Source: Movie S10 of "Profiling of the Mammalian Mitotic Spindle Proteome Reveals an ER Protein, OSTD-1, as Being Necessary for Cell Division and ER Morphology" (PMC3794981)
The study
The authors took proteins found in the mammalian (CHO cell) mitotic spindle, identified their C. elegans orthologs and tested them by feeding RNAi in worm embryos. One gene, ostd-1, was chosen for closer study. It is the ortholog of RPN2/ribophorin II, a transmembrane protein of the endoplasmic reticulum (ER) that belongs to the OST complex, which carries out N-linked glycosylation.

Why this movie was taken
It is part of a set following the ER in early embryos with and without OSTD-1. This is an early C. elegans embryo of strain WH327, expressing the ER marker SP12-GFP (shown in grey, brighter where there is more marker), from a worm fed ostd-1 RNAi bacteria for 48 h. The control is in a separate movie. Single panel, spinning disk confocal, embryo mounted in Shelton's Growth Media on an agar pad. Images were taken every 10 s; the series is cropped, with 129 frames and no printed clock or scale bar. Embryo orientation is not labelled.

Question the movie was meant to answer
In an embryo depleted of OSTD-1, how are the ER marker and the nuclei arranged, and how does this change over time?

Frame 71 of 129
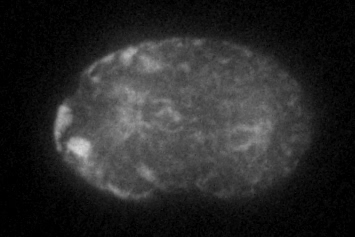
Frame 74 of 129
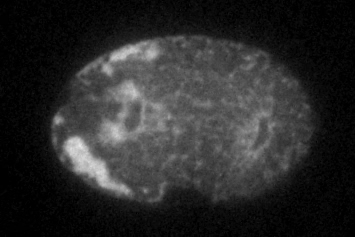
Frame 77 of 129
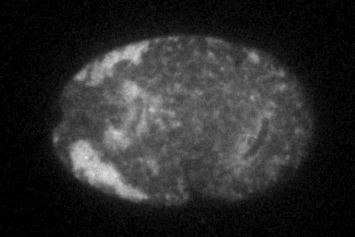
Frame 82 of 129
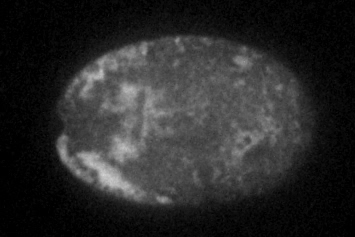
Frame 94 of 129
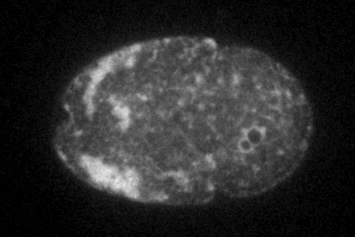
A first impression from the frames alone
Furrow position drifts toward the posterior and then back toward the anterior. Seen: the first one-sided notch lies near mid-length at about frames 66-77. It lies progressively more posterior through frames 88-113, roughly 60-65% of the length from the anterior end. Both notches then shift anteriorly from 113 to 127 while the embryo outline stays almost fixed, and the boundary is again near mid-length at 128-129. The notes treat the furrow as holding in place. Inference: this may be a slow oscillation of an unsealed furrow, with cytoplasm passing between halves or unequal polar tension shifting the boundary. Established knowledge: in other cells, unbalanced polar cortical tension makes the cleavage position oscillate. Focal jumps at 102 and 128 affect the endpoints, but the drift within 85-101 and 113-127 is gradual.

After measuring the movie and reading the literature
First cell boundary slides back, then forward
In three of four worm embryos lacking the ER protein OSTD-1, the boundary made by the first cell division slid toward the rear and then back toward the middle over several minutes; one of two control embryos did not do this and the other showed a smaller forward drift.

The tests that would settle this, z-stack volumes, a tension or myosin marker and a mixing assay, are not available in these movies, so the cause is open. What is seen is a boundary that does not stay put.

The first division of the worm zygote gives a large anterior cell, AB, and a smaller posterior cell, P1. In the main movie, an OSTD-1-depleted embryo, the lower furrow notch moves from 53.5% of embryo length at frame 66 to 67.5% at 104-109, then to 56% at 127; the upper goes 66>71>61%. The reader's observation holds, with a more posterior extreme than stated and an upper notch that does not quite return to mid-length.

Focus jumps at 101>102 and 127>128. Between them the outline area changes 2.4% while the posterior share of the section rises from 0.26 to 0.385. The values after 128 are threshold-sensitive and I do not rely on them. Slow tilt is not excluded.

The path is seen in 3 of 4 RNAi movies. In S9 both flanks reach about 64.5% and return to 54%, share 0.33>0.46. In S2 the membrane foot moves 56>64>39.5% as an incomplete furrow regresses; its upper flank could not be tracked. S3 does not translate: it tilts and partly straightens. Controls are not uniformly clean. S1 stays at a share of 0.413-0.44; in S8 the upper foot moves 61.5>54 and the share 0.38>0.424, with shifting poles. Some anterior drift may therefore be ordinary, and two controls cannot set its range.

An open boundary is shown only in S2. In S9 an ER line crosses most of the embryo, and in the main movie the halves look different in texture at 124-127, although my texture measurement gave no clear step. A changing tension or pressure balance acting on a weakly anchored boundary is my preferred inference, about 0.4. 'Oscillation' is not supported: no movie shows more than one excursion.

Figure 3F-G plots posterior placement at furrow initiation and completion; Figure 4's montage of this movie stops near frame 91. The nearest opened result is the tension-driven bulge and flattening of the wild-type AB/P1 contact. What remains as new is the later back-then-forward slide of the boundary feet, in three embryos. I score it a new case of a known kind. It needs z-stacks of membrane and myosin in many RNAi and control embryos, and photoactivation across the boundary.

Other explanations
1. Refocusing or tilt of the furrow plane (about 0.2 as the whole explanation). For: two focal jumps in the main movie, no z-stack, S3 visibly tilts. Against: smooth return inside the jump-free run with outline area changing 2.4%; both flanks move the same way in S10 and S9. Slow tilt is not excluded.
2. Ordinary behaviour of a two-cell embryo, perhaps exaggerated (about 0.15). For: in S8 the upper foot moves 61.5>54 and posterior share 0.38>0.424 (0.357 at f65, when the outline is poorly segmented); in S1 the mid-boundary bulges 55>61 and returns to 57.5. Against: S1 feet stay within 52-59% and its share within 0.413-0.44; S8's lower foot barely moves and its poles shift as the embryo fills the shell.
3. A regressing furrow carried by cortical flow (about 0.25). For: S2 drift and regression coincide; lower-flank flow in the main movie is anterior, -1.2 to -1.8 px/frame around the notch at f120-126, though this cannot separate the boundary from cytoplasm. Against as sole cause: main-movie notches deepen during the return (lower about 7-9 to 14-16 px).
4. Net cytoplasm or water shift between halves: volume and permeability unmeasured; cannot tell.

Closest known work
Nearest opened: PMC3254656 Fujita & Onami 2012 (passages). In wild type the AB/P1 contact is flat, bulges toward P1 (max 3.4 um at about 8 min) and flattens, through higher actomyosin tension in AB. Same: the first boundary moves under unequal tension. Differs: an intact contact curving, not its feet sliding along the shell, and the bulge goes the other way from the anterior return.
PMC3794981 (opened; source): posterior placement and cytokinesis failure, not the later movement.
PMC3653792 Stevens & Spang 2013 (opened, passages): OST knockdown gives cytokinesis failure and osmosensitive, permeable embryos; no boundary drift in passages read.
PMC7972452 Jankele 2021 (opened, passages): AB/P1 sizes equalised through LIN-5 manipulation at division, not by later drift.
PMC9799973 (abstract only): asymmetric cortical ECT-2 and flows in zygote cytokinesis.
Recalled, not found or opened: Sedzinski 2011 (polar tension and furrow oscillation) and Pacquelet 2015 (furrow displacement in C. elegans); leads only.
Left as new: the late posterior-then-anterior slide of the boundary feet in 3 of 4 ostd-1 RNAi movies.

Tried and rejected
Texture profiles to locate the internal boundary: noisy, no clear step, so they support neither separation nor mixing. Viterbi tracking of the S2 upper flank locked onto an anterior membrane aggregate and S1 tracking lost the furrow; both discarded, S1 remeasured from the membrane line. Upper flank of S2 therefore not tested. Optical flow is regularised and cannot separate boundary from cytoplasm. Early S8 values unreliable, as segmented area grows 26,692>30,803 px. My first wording, that neither control showed a comparable shift, was withdrawn because of the S8 upper foot. Literature searches did not return the two remembered papers.

